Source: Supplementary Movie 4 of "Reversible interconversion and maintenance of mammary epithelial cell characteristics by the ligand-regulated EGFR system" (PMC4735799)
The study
The authors grow MCF10A, an immortalised human mammary epithelial cell line that needs EGF receptor signalling to proliferate, in medium with EGF ("E-cells") or with the same molar amount of amphiregulin, AREG ("A-cells"), and compare cell shape, contacts, movement and gene expression.

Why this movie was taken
From the file order it is probably the second of four movies (2a–d in the text) testing the role of the adhesion protein E-cadherin with a neutralizing antibody. The file does not state the condition, so it is unsure whether these are E-cells or A-cells and whether the antibody was added. Cells are unlabelled on a culture dish, in greyscale phase contrast, in a single panel. The printed clock runs from 1 h to 36 h 40 min; frames are about 20 min apart, judging from the clock and frame count. No scale bar is visible.

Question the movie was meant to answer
How do the cells move and contact their neighbours over time in this condition, for comparison with the other movies of the set?

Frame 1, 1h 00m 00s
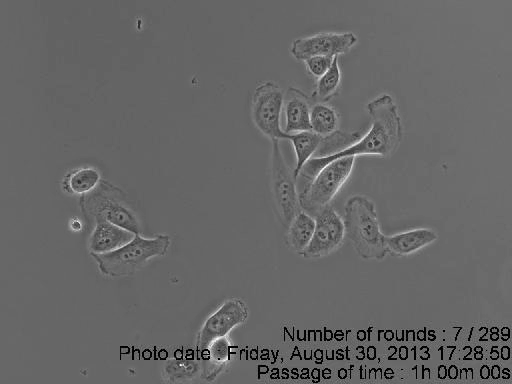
These MCF10A mammary epithelial cells are sparsely plated and already motile, holding loose contacts while much of their edge stays free to crawl. Each cell can push actin-driven lamellipodia forward, grip the dish through integrins, and contract its rear. Where neighbours touch, E-cadherin normally binds E-cadherin and couples to actin through catenins, so cells can cohere and move as a sheet. EGF receptor signalling drives both proliferation and motility, and in other work EGF and AREG differ in how long they leave the receptor active and on the surface. The series asks how ligand and E-cadherin adhesion together set the balance between scattering and cohesion; which condition this is remains unstated.

At 1 h about twenty cells form small, open groups with gaps between them, not a tight epithelial island. One cell in the largest group is strongly polarised, with a broad ruffled front facing open dish and a long, thin rear still lying along its neighbours. In the close-up, three spread cells abut along sharp borders while the lowest extends thin lamellae outward; phase contrast cannot say whether those borders carry E-cadherin. The compact, bright-rimmed cell above them is thicker and less spread, perhaps retracted or still attaching. Prominent nucleoli and intact nuclei suggest most cells are healthy and in interphase.

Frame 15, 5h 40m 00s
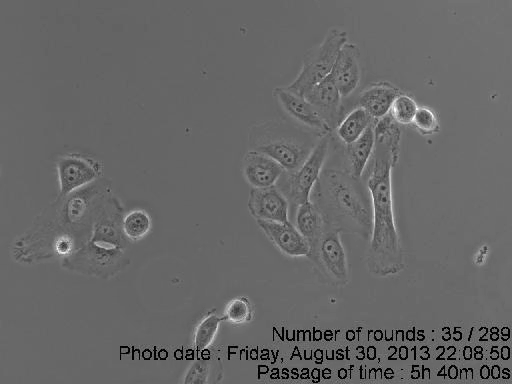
The cells divide and crawl from the outset while staying in loose association: contacts break and reform within an hour or so. At least five cells in or beside the groups divide here. One at the top of the larger group is a sphere at 1 h 40 and two at 2 h; another at its lower edge rounds at 2 h and is two by 2 h 20; one in the smaller group cleaves between 3 h 40 and 4 h, and one on the larger group's flank between 4 h 20 and 4 h 40. The receptor is therefore probably driving the cell cycle as well as motility.

The polarised cell shows both in turn. It pulled in its long rear between 1 h 40 and 2 h 40, probably by actomyosin contraction and integrin release, became fan-shaped, drew out a new tail by 4 h 20, then rounded by 5 h on that tether; its two small daughters now touch at the group's margin. A thick, poorly spread cell left the group's lower edge, stood clear at 3 h 20, touched the group at 4 h and was separate again at 5 h. It is probably the stretched cell now along the flank, so losing contact need not mean leaving.

In the smaller group the compact cell has spread, so it was not failing, and the two flat cells now facing each other across a slit are probably the sisters born at 4 h. A floating round body settled on their broad flat neighbour by 1 h 20 and a second by 5 h 20; they may be dead-cell remains being held or engulfed. None of this identifies the ligand or shows E-cadherin blockade.

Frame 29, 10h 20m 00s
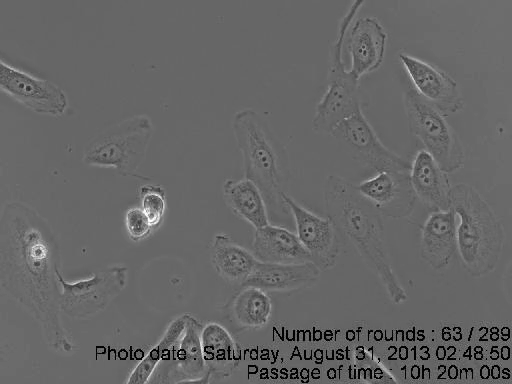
Dispersal now outpaces cohesion, and it begins between sisters. In the smaller group the slit between the two flat cells, probably the daughters born at 4 h, widens into an open space by 7 h 20, and by 8 h one cell has crawled clear. The fan-shaped cell's two daughters do the same faster: spread by 6 h 20, they draw out a thin strand at 6 h 40 and 7 h, and it is gone by 7 h 20. One then stands alone and returns to the flank by 8 h 40, so separation stays reversible. Opposing traction probably peels these contacts or pulls on a late cytokinetic bridge.

The larger group has loosened into chains joined at narrow tips, with bare dish between them. A long, thin process at the upper edge persists from 7 h 20, perhaps a tail whose adhesions resist release. The earlier impression that cells do not scatter fits only the first hours.

Proliferation continues too. The smaller group's upper cell narrows to a teardrop on a thin tether, becomes a sphere by 8 h 20, and from 8 h 40 looks like a cell with a second round body perched on it, out of focus. It drifts into contact with another thick cell, and by 10 h three bodies are there, so this rounding was probably a mitosis in which one daughter stayed on top of its sister. Weak E-cadherin adhesion could explain the loosening; so could strong ligand-driven motility.

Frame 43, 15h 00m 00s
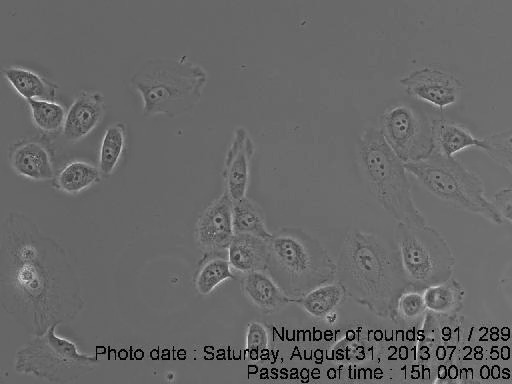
Proliferation continues steadily, and new daughters partly rebuild the loosened groups. A cell trailing a long thin process at 12 h is probably the sphere seen at 12 h 40; two daughters sit there by 13 h and have spread by 14 h 20. Mitotic cells dismantle most integrin adhesions and stiffen their actin cortex, then re-attach. Two spheres at 13 h 20 and one at 14 h 20 are pairs 20 min later, making four divisions in the clear part of the field, so growth signalling is effective, whichever ligand is present.

Rounding alone is not division. A third bright, round cell at 13 h 20, among the compact cells, is a single spread cell again by 14 h, with three cells in that group before and after. These small cells seem to lift and flatten as they move.

The perched daughter of the earlier division has settled, giving three separate compact cells by 11 h. The central cells were scattered at 12 h 40 but form a connected cluster by 15 h, so dispersal has not simply continued. Two of its links join daughters of the 13 h 40 divisions, so some of this regrouping is sibling contact. Other contacts remain brief: a thin tether to the crescent-shaped cell at 12 h 40 is gone by 13 h 20. Regrouping argues against complete loss of adhesion, but does not establish E-cadherin function.

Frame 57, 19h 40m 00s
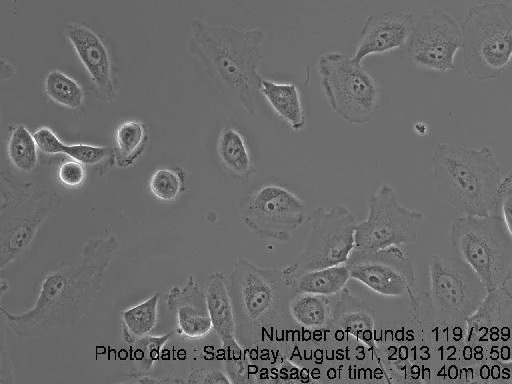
Division and dispersal now run together, and dividing need not keep daughters in contact. The broad flat cell that carries two round bodies over its nucleus, held since the first hours and now granular, becomes a sphere by 17 h 20 and is two touching cells by 17 h 40. The granular lump stays between them, suggesting that the remains were engulfed or firmly stuck; epithelial cells of the mammary gland clear dead cells in other work (PMC3022573). The flat daughters face each other across a slit at 18 h 20 that opens into a curved gap by 18 h 40, and by 19 h 40 they lie apart, the same sequence as the sisters of the first hours.

The cluster at 15 h proved temporary. One elongated cell stretched away on a tether at 16 h 20 and was free by 16 h 40; a second did so 20 min later and was free by 17 h, probably once traction overcame the contact. Two spheres near the upper margin at 17 h give pairs at 17 h 20 and 17 h 40, and another pair lies above the flat cells at 18 h.

The compact cells scatter and meet again, while larger spread cells reassemble below the gap with ruffled borders. Contacts can therefore still form but seldom stabilise, consistent with weak E-cadherin adhesion or simply high motility.

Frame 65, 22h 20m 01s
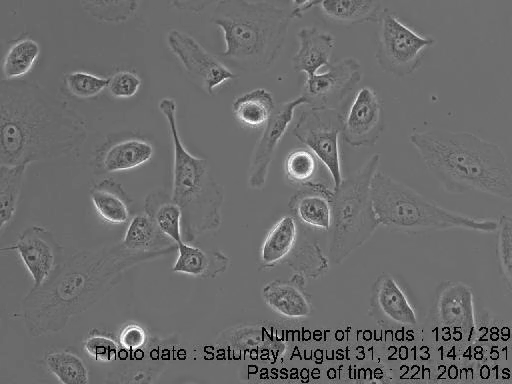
Proliferation remains brisk, and the division products now show how sibling contacts end. The small cell beside the broad flat one rounds into a sphere by 20 h and is two small touching cells by 20 h 20; these spread while joined by a narrow link from 20 h 40 to 21 h 20, then lie apart by 22 h 20. That link may be a late cytokinetic bridge or a simple tether, pulled out as each daughter crawls. Two more spheres, at 21 h and 21 h 20, each give a small touching pair within 20 min; both pairs have respread by 22 h 20 but still touch, the first at a narrow neck.

Two large flat cells behave differently: they share a straight border at 21 h that survives to 22 h 20, even as one draws out a long process on the opposite side. The last note's "seldom stabilise" therefore fits the compact, fast cells better. Residual E-cadherin or simply slower movement could preserve this border; without labelling, they cannot be separated.

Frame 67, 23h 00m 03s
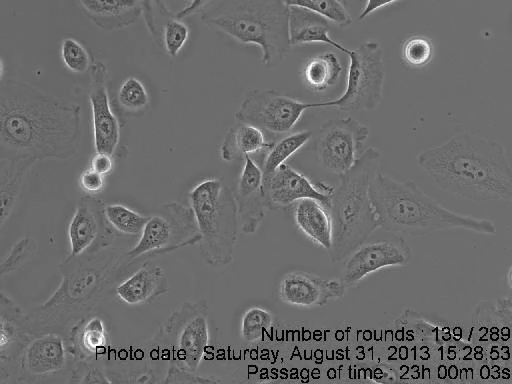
Mitotic turnover stays fast, and the contacts that survive are now visibly under load. The sphere amid the central cluster at 22 h 20 is two touching daughters by 22 h 40; by 23 h they have probably respread as separate cells, so integrin adhesion and crawling seem to return within about 20 minutes. A second cell, rounded at 22 h 40, is a tight pair by 23 h, and a spread cell on the opposite flank has apparently balled up over those last 20 minutes.

A flat cell crawls away from the crescent-shaped one, drawing their junction into a long, unbroken tether between concave edges. That contact resists traction, though whether E-cadherin or membrane adhesion holds it is unknown. The tailed cell kept its tail tip pinned until 22 h 40, then pulled it in by 23 h, consistent with rear adhesions releasing. The large flat pair's straight border persists, as noted before.

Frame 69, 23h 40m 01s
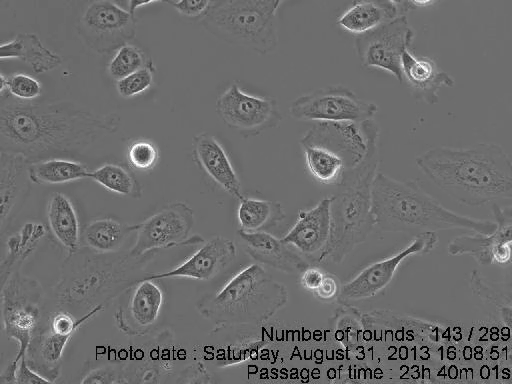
Fast mitosis and fast crawling continue, and together they open the central cluster into a loose chain with bare dish around it. Contact with the crescent-shaped cell fails first: both tethers are gone by 23 h 20, so the junction that seemed to resist traction lasted only briefly.

One cell shows the crawling cycle in two steps. It has a broad, ruffled lamella by 23 h 20, while its thick body lags; the body then moves into that area by 23 h 40, probably drawn by actomyosin contraction against new integrin adhesions.

Below the cluster, a spread cell probably rounds by 23 h 20 and gives two small touching daughters by 23 h 40. The earlier tight pair has respread but stays joined by a narrow link, perhaps a late cytokinetic bridge. The cell that balled up by 23 h looks different: at 23 h 20 it stands tall and out of focus, and by 23 h 40 a ringed round body sits on a spreading lamella with a tapered process. This may be one daughter perched on a sister that has already respread, as in the pair of 8 h 40 to 10 h 20, or a single cell reattaching. The flat pair's border persists.

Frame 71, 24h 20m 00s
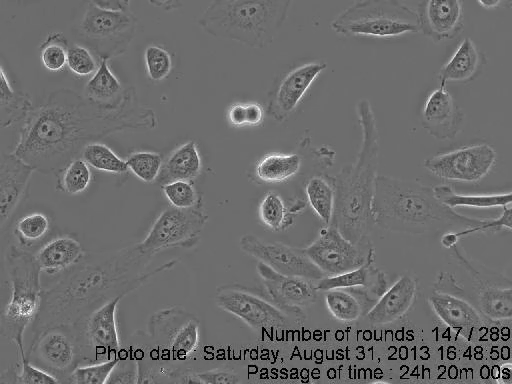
Proliferation and crawling both continue, and one mitosis now shows its cytokinesis directly. A spread cell near the centre of the open dish is a sphere by 24 h and a dumbbell at 24 h 20, its cleavage furrow probably being closed by an actomyosin ring. The earlier sphere beside the loose chain is two touching daughters by 24 h; by 24 h 20 only spread cells remain there, some joined at narrow points, though crowding makes it unsafe to say which are the siblings. Where the ringed body sat on a lamella, two spread cells lie close together by 24 h, and a pair joined by a thin strand is there at 24 h 20. That cell had therefore probably divided, its upper daughter settling about 40 min after being seen perched.

Rounding alone is still not proof of division: the bright-rimmed cell with the ruffled lamella balls up by 24 h, and its probable successor is a single, elongated, still thick cell at 24 h 20. The tailed cell stretches its rear further until 24 h, then is probably the compact cell with ruffles on its forward side, its rear adhesions having released.

Below the flat pair, whose border persists, recent daughters and neighbours have gathered into a loose cluster, so the opening of the centre was again only local.

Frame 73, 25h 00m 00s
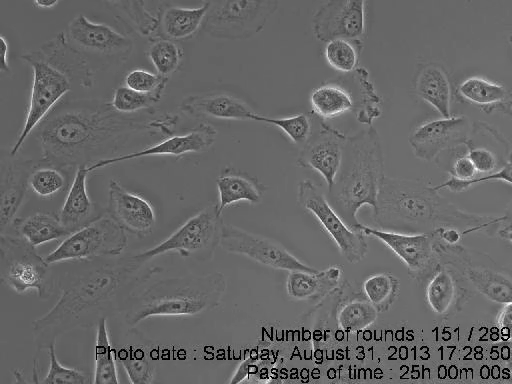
Cytokinesis now passes directly into migration. The dumbbell's daughters have respread by 24 h 40 but stay joined at a narrow neck, and by 25 h they crawl apart on a long, unbroken strand. Because this link continues from the furrow, a late cytokinetic bridge is now more likely than a newly made E-cadherin contact, although retained membrane adhesion could also hold it. A surviving sibling link is therefore poor evidence of cohesion.

A second pair among the chain looks alike. Two cells joined at a narrow tip at 24 h 40 have moved apart by 25 h, one trailing a long tail that still reaches the other. They may be the siblings of the 24 h division beside the chain, though crowding leaves that uncertain, so this tail could also be a stretched bridge.

Proliferation continues: a broad cell beyond the flat pair rounds by 24 h 40 and is two small touching daughters by 25 h. The thick, bright-rimmed cell instead puts out a large ruffled lamella and is probably the single thick cell further forward at 25 h, supporting reattachment without division. The flat pair keeps its border while one partner shortens its long process by 25 h, and the loose cluster below opens again.

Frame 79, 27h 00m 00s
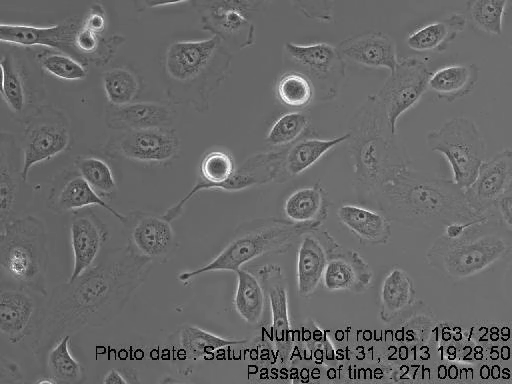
Cells keep alternating migration with mitosis, and their links prove short-lived. The daughters' strand is gone by 25 h 20, after abscission or tearing, and they crawl on separately. The tailed cell's contact with its neighbour is lost by 25 h 40.

Mitotic entry can be followed in one migrating cell. It carries a wide, ruffled lamella until 26 h 20, has withdrawn it by 26 h 40, and is probably the sphere resting against an elongated neighbour at 27 h; adhesion disassembly and cortical stiffening would drive this. Another sphere, probably the elongated cell of 26 h, remains undivided from 26 h 20 to 27 h, plausible for mitosis. Elsewhere, spheres at 25 h 40 and 26 h 40 each give touching pairs within 20 minutes.

A broad cell leaves its flat neighbour, pulling its tail free by 27 h. The flat pair still barely moves, so contact persistence tracks low motility here; E-cadherin's contribution remains unresolved.

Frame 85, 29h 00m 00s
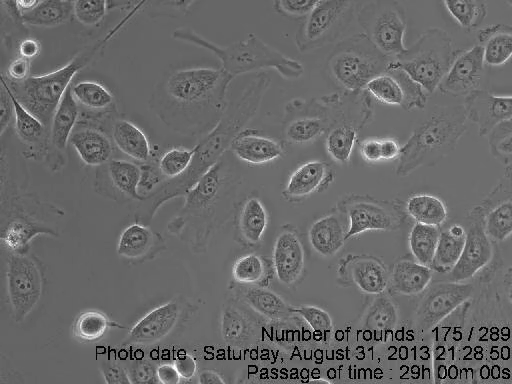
Proliferation now reaches even the flat, slow cells, and mitosis probably ends the long-lived contact between the flat pair. Both partners hold their places until 28 h 20; at 28 h 40 one seems to lose its distinct nucleus while still flat, and two small touching daughters lie at its position by 29 h. Rounding would pull its margin off its neighbour. The other partner is still flat at 28 h 40 with a large, clear nucleus; by 29 h no flat cell remains there, and a thick, bright-rimmed oval with a frilled margin lies at its position, probably the same cell rounding up. The border thus lasted only while both cells stayed in interphase.

Both spheres of 27 h cleave by 27 h 20, confirming them as mitotic. Siblings recover at different rates: by 27 h 40 one daughter of the upper sphere has a ruffled lamella while its sister is still round, then by 28 h 20 they have crawled apart. One daughter of the lower sphere, perched on the elongated neighbour and its sister, stays round through 28 h 20, an hour after cleavage. Further spheres yield pairs at 28 h 40 and 29 h.

Compact cells now abut beside the cleared area, but whether this reflects E-cadherin adhesion or rising density is open.

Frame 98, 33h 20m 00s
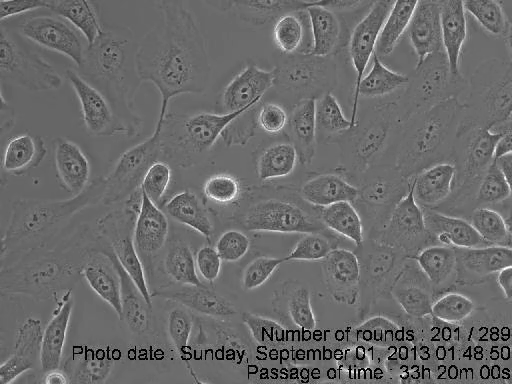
Continued proliferation is now filling the dish. The rounding oval at the second flat partner's place is probably the pair of small, blebbing bodies there at 29 h 20, flattening by 29 h 40, so both slow cells have apparently divided within about 20 min of each other. Spheres at 30 h 20, 30 h 40 and 31 h 20 give touching pairs 20 min later, and one at 33 h has become two small touching cells by 33 h 20; the siblings of 31 h 40 are joined at a narrow neck. The enlarging population closes much of the open space through the centre, but as a crowded, irregular layer and not a cobblestone epithelium. A bright oval at 33 h 20 is probably entering mitosis, though its parent cannot be named securely.

Crawling continues despite the crowding. One cell, stretched out on a long tail at 29 h 40, moves its body forward while the tail's swollen tip lags at 30 h 20; it is probably the shorter spindle of 31 h, its rear adhesions released. By 33 h 20 thin tails seem to lie across flat neighbours, suggesting that contact does not reliably stop protrusion. More borders now abut, but density alone could cause this, so it is not evidence of restored E-cadherin adhesion.

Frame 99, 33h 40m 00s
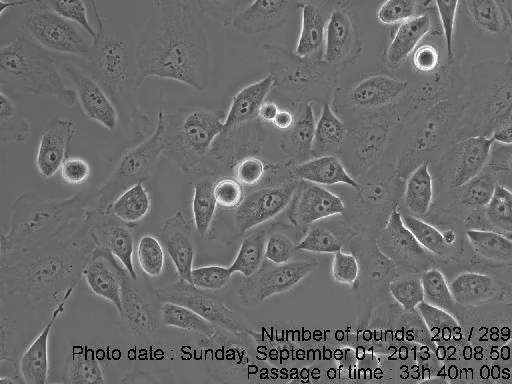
A burst of mitosis runs alongside tail retraction, so the fuller layer is still being remodelled. The central sphere of 33 h 20 has cleaved into two small touching daughters. The bright oval has rounded further, supporting the earlier reading of mitotic entry. The sphere touching it is probably the neighbouring polygonal cell, now missing from its place; short remnants beside the sphere may be retraction fibres. These two spheres are too large to be sisters, compared with the new daughters. Two more spheres have appeared: one probably replaces a spread oval cell at the sparser flank, the other has no clear parent.

Several long links have vanished within 20 minutes. The large flat cell has lost its process to the cell below and now ends in a smooth, concave edge, as expected when actomyosin tension pulls in a released margin. Two thin tails lying over or along neighbours are also gone, so overlap did not anchor them. Crowding has not stabilised contacts, though E-cadherin's role remains unresolved.

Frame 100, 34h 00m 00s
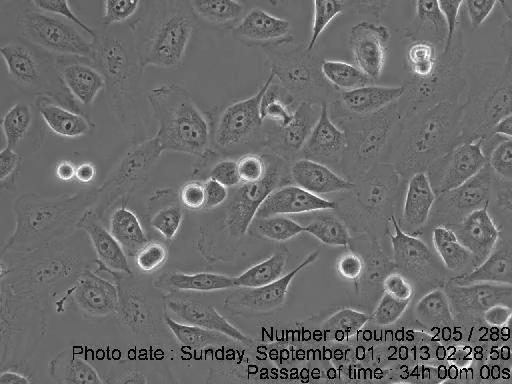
The mitotic burst moves into cleavage and respreading, and daughters recover quickly. The sphere at the sparser flank has become two small, touching daughters, and the one without a clear parent is now two-lobed, so both were mitotic. The central siblings are no longer both spheres; at least one is now thick and angular, with processes, as expected when integrin adhesion returns.

Around the two large spheres, two small, flattening cells now lie between two spheres. Probably one mother divided and its daughters respread, while the adjacent tapered cell, now missing from its place, rounded up. Alternatively, both mothers divided and each left one daughter still round. Below, a compact cell has become a sphere, perhaps entering mitosis.

The long-tailed spindle cell has left its place. Its body has probably been drawn up to the beaded tip by actomyosin, though a neighbour could have moved there instead. Contacts still turn over without forming a sheet.

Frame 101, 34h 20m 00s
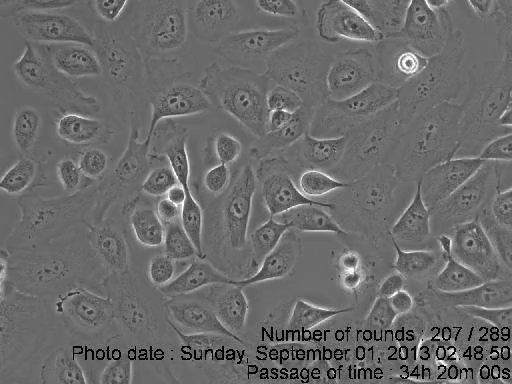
The mitotic burst now passes into respreading, with siblings still linked. Around the two large spheres, the count rises from four cells to about six: two small touching spheres, a finely granular pair joined at a narrow neck, and two spindles in a chain. Most likely both spheres were mothers and have now divided, favouring the earlier idea of one completed division beside them, while that division's flattened daughters probably elongated into the spindles. Crowding makes these identities uncertain. The necks are probably late cytokinetic bridges, not new E-cadherin contacts.

The daughters at the sparser flank flatten but still touch, as integrin adhesion returns; the oval below probably gave the two small cells at its place. Nearer the lower edge, one sphere becomes two bright bodies fringed with small blebs, consistent with cytokinesis, though cell death cannot be excluded.

The two-lobed body is now a ringed sphere with a small tapered process emerging from beneath it. The ringed sphere covers about 0.7 times the area of the undivided sphere of 33 h 40, near the 0.63 expected when a sphere halves its volume. It is probably one daughter perched on its already spreading sister, the arrangement seen after the 27 h 20 division.

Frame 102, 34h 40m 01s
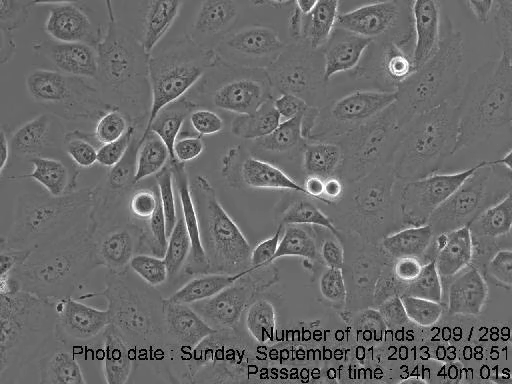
Fresh mitoses keep the burst going while the last round's daughters respread. The finely granular teardrop cell beside the central gap was probably in early mitosis: two small touching spheres now sit at its place, so rounding and cleavage apparently fit within 20 minutes. The blebbing pair is now two flattening cells joined at a narrow point, with granular nuclei. This favours cytokinesis over death, the blebs probably reflecting the contractile cortex of dividing cells.

In the crowded chain, the two small spheres are gone and slim, roughly parallel spindles fill the area, so siblings probably re-adhered and elongated under crowding. A sphere beside them is probably the thick oval neighbour entering mitosis. A second appears among the compact cells, probably from a spread cell there, but its parent is uncertain.

The ringed sphere near the upper margin remains small and round, with a triangular piece of a thinner cell showing beside it. That fits a daughter still perched on its sister, slow to re-adhere; a failing cell is the alternative. Concave edges still line the bare gap, so division has not sealed the layer.

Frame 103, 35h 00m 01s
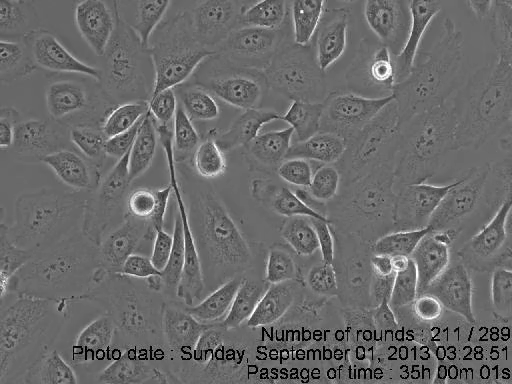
The mitotic wave keeps turning over, and daughters regain adhesion within about 20 minutes. The two spheres beside the central gap are now flat ovals touching at one narrow point, their nuclei still finely granular, as expected when integrin contacts and nuclear structure are rebuilt after division. Among the compact cells, the sphere has been replaced by two small bright bodies, probably daughters, though their unequal look leaves some doubt; just below, a spread oval cell has apparently rounded into mitosis. The sphere in the crowded chain is still undivided.

Contacts yield under pull even here. Above the new siblings, a small triangular space between three cells has widened into a crescent with concave edges, while narrow corner contacts remain, probably because actomyosin tension exceeds what those borders can bear. A teardrop cell has advanced its body along its thin process, and a chain spindle is now drawn out on a very long tail. The ringed sphere has shifted together with the tapered cell beneath it, probably its sister, so one daughter seems to be carrying the other; an hour after cleavage it has still not spread.

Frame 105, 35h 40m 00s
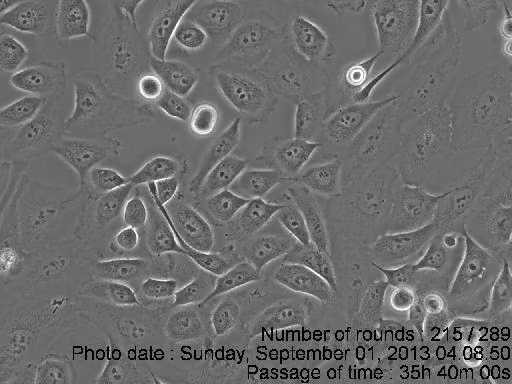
Mitosis and crawling continue together, and contacts are lost in one place while others form nearby. The sphere in the crowded chain stays round through 35 h 20 and by 35 h 40 is two small cells joined at a narrow point, one flattening before the other, confirming it was mitotic. The sphere among the compact cells cleaves by 35 h 20. Two new spheres above the chain have probably come from an oval chain cell and from the bright teardrop or its neighbour; one is now oval, perhaps elongating toward cleavage.

The very long tail lets go of the chain by 35 h 20, its swollen tip free, then shortens steadily, as expected when rear adhesions release and actomyosin reels it in. The chain's upper hub disperses as well. The crescent gap opens widely by 35 h 20, yet cells just below it now abut along straight borders. Such packing could reflect E-cadherin adhesion or crowding alone. The ringed cell, still round, keeps shifting with the tapered process beside it, consistent with a daughter riding on its sister.

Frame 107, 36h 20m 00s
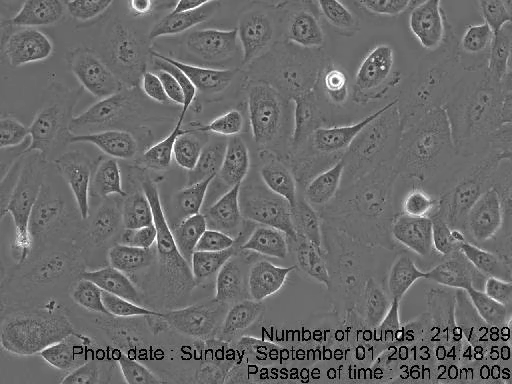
Mitosis hands straight over to crawling, and the neat packing seen at 35 h 40 does not last. Both spheres above the chain are probably mothers: by 36 h four small cells lie around their places, one still round, and by 36 h 20 none there is spherical. They are now spindles or teardrops, some linked by thin strands, so adhesion and polarity seem to return within about 20 minutes. The two lower spheres have also given way to spread cells.

A fresh mitotic entry is clear. A spread cell loses its long process and shows a shrinking, scalloped margin at 36 h, then becomes a sphere with short spikes, probably retraction fibres, by 36 h 20.

Straight borders below the crescent gap open by 36 h, while two compact cells nearby keep theirs, so contact again depends on local movement; E-cadherin's role stays unresolved. A ruffled cell with bright granules advances past the ringed body. The tapered cell under that body shows first on both sides of it, then below, so it has probably crawled beneath its round partner without shedding it.

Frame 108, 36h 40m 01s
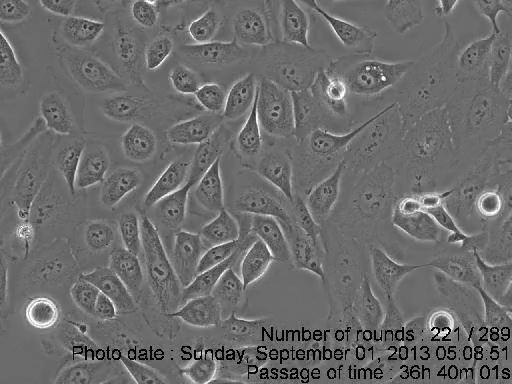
Mitosis and crawling still run together as the movie ends, and the dish remains crowded but unsealed. The sphere with retraction fibres has become two small touching bodies, so rounding and cleavage again follow within about 20 minutes. Nearby, a spread oval cell has rounded up. At the sparser flank, the broad granular cell without a clear nucleus is probably the large sphere now beside its old position, as expected for mitotic entry.

Crawling still breaks contacts. The long flat spindle's body moves into its broad front as its tail shortens, probably by actomyosin contraction, while the stacked compact cells beside it lose their straight borders. A smaller spindle releases its long process and now nestles against two neighbours, so contact is exchanged, not simply lost. The ringed body, probably the daughter born at about 34 h, is still round on a spindle-shaped cell; after 2 h 40 it may be failing, since most daughters here respread within 40 minutes.

Over 36 h, adhesion is possible but rarely lasting. That fits weak E-cadherin or strong motility, and these images cannot decide which.

